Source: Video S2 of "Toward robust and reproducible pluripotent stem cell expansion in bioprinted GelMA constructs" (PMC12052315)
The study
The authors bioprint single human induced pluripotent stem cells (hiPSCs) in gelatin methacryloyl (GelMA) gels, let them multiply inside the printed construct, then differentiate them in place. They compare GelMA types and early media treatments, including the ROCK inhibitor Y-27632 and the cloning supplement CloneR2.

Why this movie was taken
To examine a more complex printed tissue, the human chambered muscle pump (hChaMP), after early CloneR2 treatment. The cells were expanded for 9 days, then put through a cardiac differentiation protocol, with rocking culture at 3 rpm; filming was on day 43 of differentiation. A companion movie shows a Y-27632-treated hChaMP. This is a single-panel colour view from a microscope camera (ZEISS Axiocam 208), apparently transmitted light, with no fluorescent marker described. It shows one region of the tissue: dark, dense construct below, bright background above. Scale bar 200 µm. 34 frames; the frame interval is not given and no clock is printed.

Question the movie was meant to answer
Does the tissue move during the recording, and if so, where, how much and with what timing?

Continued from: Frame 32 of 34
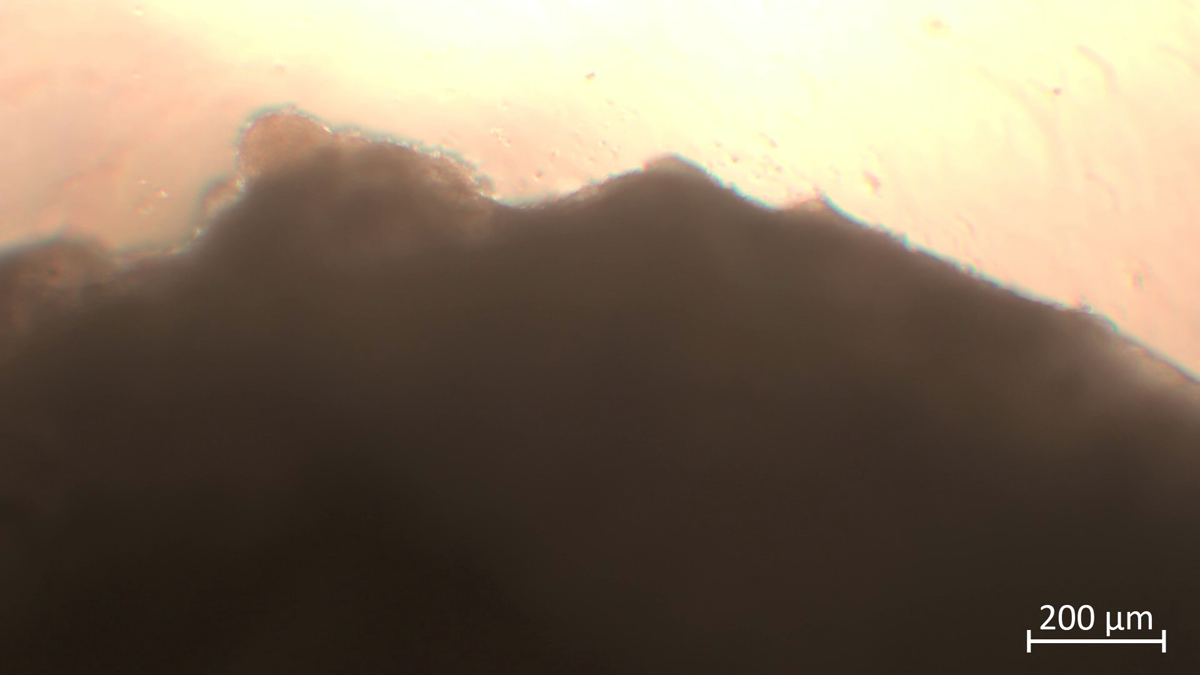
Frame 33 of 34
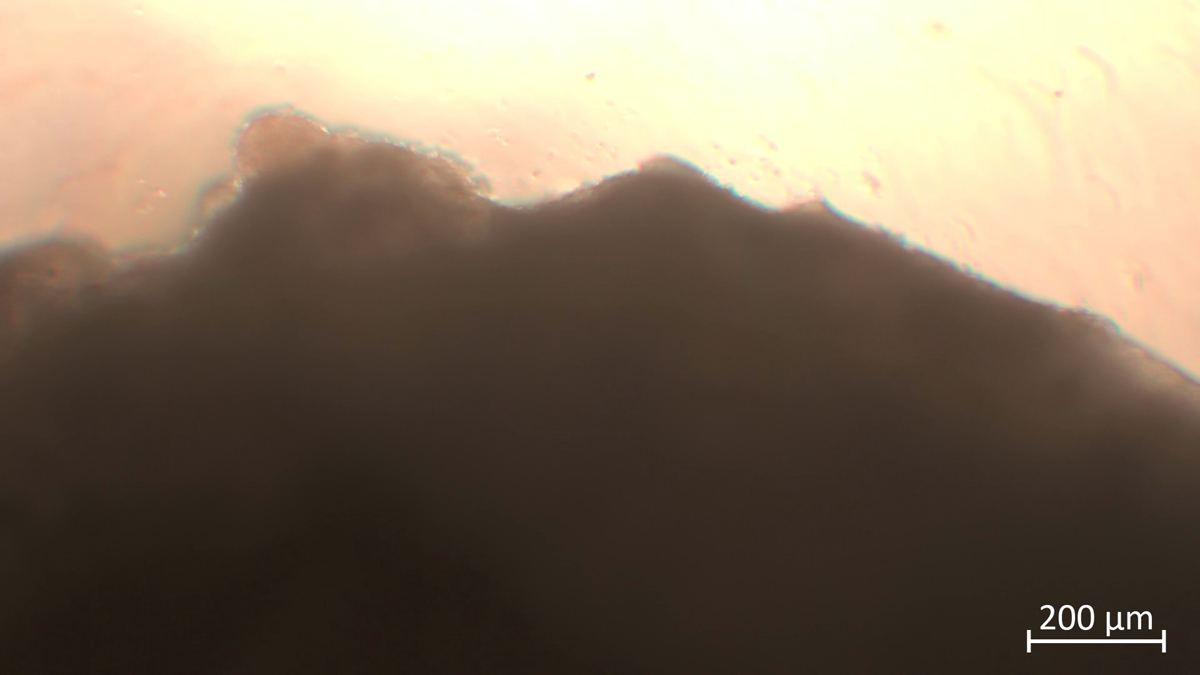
The heart tissue finishes relaxing instead of rebounding outward at once. The central peak slides about 6 µm and the bud about 4 µm back toward the bud end, while the flank bump moves only about 1 µm, so the peak-bump gap widens by 5 µm and returns to rest. Together with the 3 µm regained in the previous step, this undoes the whole fourth shortening.

Cardiomyocytes that clear their calcium stop pulling, and the elastic matrix carries the peak and soft bud back; a dish moving as one piece would not separate these landmarks. The recovery is spread over two steps, as at frame 6, whereas it was mostly done in one step at frames 15 and 24. With so few frames per cycle, that may only reflect when each frame fell.

The bump and far flank sink another 1-2 µm, and far specks sink by up to about 3 µm, so the settling is still under way. The outward rebound is probably one step late, as it was after the settlings at frames 6 and 15.

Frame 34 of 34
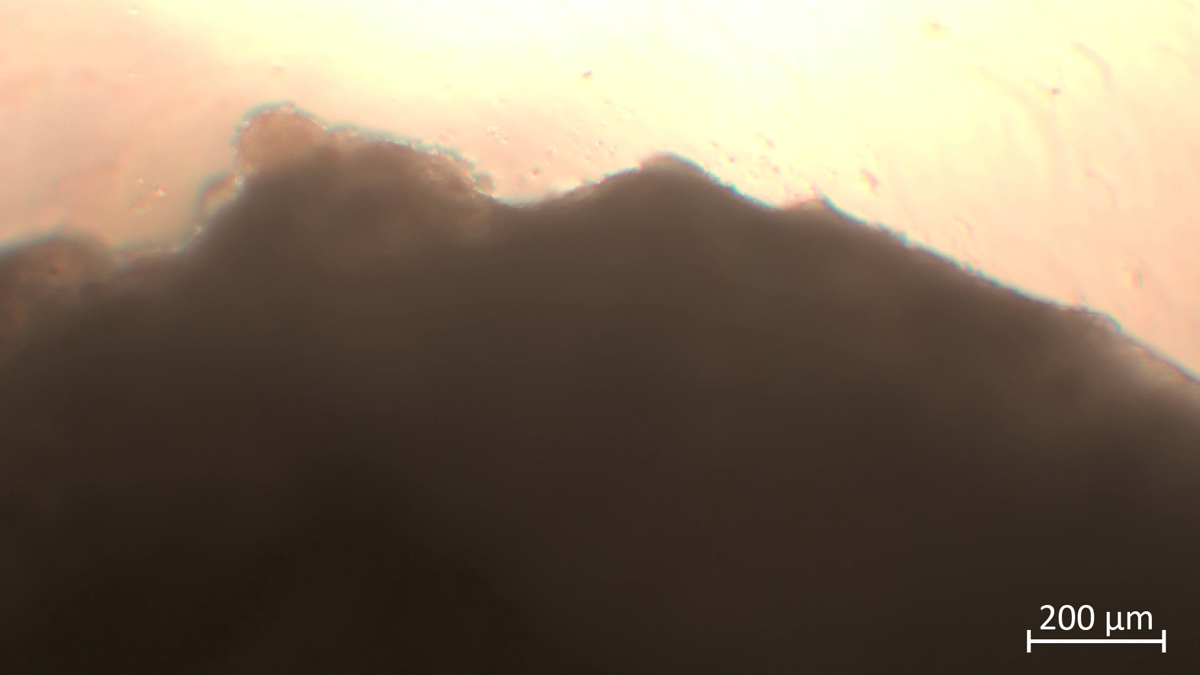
The heart tissue makes its outward rebound with the local patch relaxed. The margin lifts evenly by about 3 µm from the bud to the far flank, the central peak and flank bump keep their resting distance, and far specks rise by about 3 µm. The lifts are now four, four, five, four, four, four and five steps apart, so the rhythm lasts through the recording. Sideways, far specks slide 4-5 µm toward the bud end while the tissue moves 1-2 µm toward the flank, so the medium again does not simply follow the edge.

Overall, the tissue moves at two rates. The whole edge swings by a few micrometres every four or five steps, and the stretch between peak and bump shortens by about 8-9 µm and fully recovers every eight or nine. Beating cardiomyocytes explain the local strain best; some dish movement may still add to the shared swing. The real rate cannot be given without the frame interval. A calcium signal, or loss of the rhythm under a contraction blocker, would confirm the cardiac origin.

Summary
In a working printed heart tissue, pacemaker-like cells fire spontaneously, gap junctions spread the signal, and calcium-driven sarcomere shortening pulls on matrix that then recoils. Here the construct is opaque, so only its lobed margin reports such force, and it does so in two ways. The stretch between the central peak and the flank bump, roughly 220 µm long, shortens by about 8-9 µm (near 4%) and recovers fully four times, beginning at frames 3, 12, 21 and 29 and back at rest by frames 6, 15, 24 and 33. Specks outside the closing notch are pushed outward and fall back. The whole margin also swings by a few micrometres about every 4.3 steps, settling inward at about frames 2, 6, 11, 15, 19, 24, 28 and 32 and lifting at 4, 8, 12, 17, 21, 25, 29 and 34. Each shortening starts one step after every second settling. The margin shows no lasting remodelling. Beating cardiomyocytes are the best explanation of the local strain; no signal here reports calcium or voltage.

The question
Yes, the tissue moves. The strongest evidence is local: peak and bump converge at frames 3-5, 12-14, 21-23 and 29-32 and lie at their resting distance otherwise, one cycle per eight or nine steps. Dish movement would carry both together. The whole-edge swing is about 2-5 µm in and out and up to about 7 µm sideways at the bud and peak. Far specks share the inward and outward part but move largely out of step sideways, and a faint background pattern does not oscillate with them, so stirred medium is more likely than a moving dish. That pattern may not belong to the dish, so some dish movement remains possible. In the companion Y-27632 movie the margin also moves by up to about 10 µm, every four to seven frames, and nearby specks move with it while a background mark stays still. The rate cannot be given without the frame interval, and coarse sampling could disguise a faster beat. For scale, another tissue differentiated in place after printing beat at about 0.8 Hz (PMC13336075). One tissue cannot show what CloneR2 contributed.

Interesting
The patch between peak and bump contracts at half the rhythm of the whole edge. The 2:1 timing is fairly certain; its cause is a guess. The patch may skip alternate signals because conduction is weak or calcium recovers slowly, or two regions may beat in turn. Calcium or voltage mapping at higher speed would separate these.

Far specks drift about 9-19 µm toward the bud end and 5-27 µm inward over the movie, while debris just beyond the bump drifts about 10 µm outward and 5 µm toward the bud end. Such opposed drift suggests circulating medium, perhaps pumped by the beating tissue, since an earlier hChaMP moved liquid with each contraction (PMC10636629). Convection or settling could contribute. Tracking beads before and after blocking contraction with blebbistatin would test this.

The bud stays translucent and moves without shortening, while the interior is opaque. The bud may hold fewer cells or non-muscle cells. Whether the thick core is alive is unknown; cores of an earlier GelMA/collagen cardiac construct became largely acellular (PMC13336075). Sections stained for troponin T, stromal markers, matrix and cell death would tell.

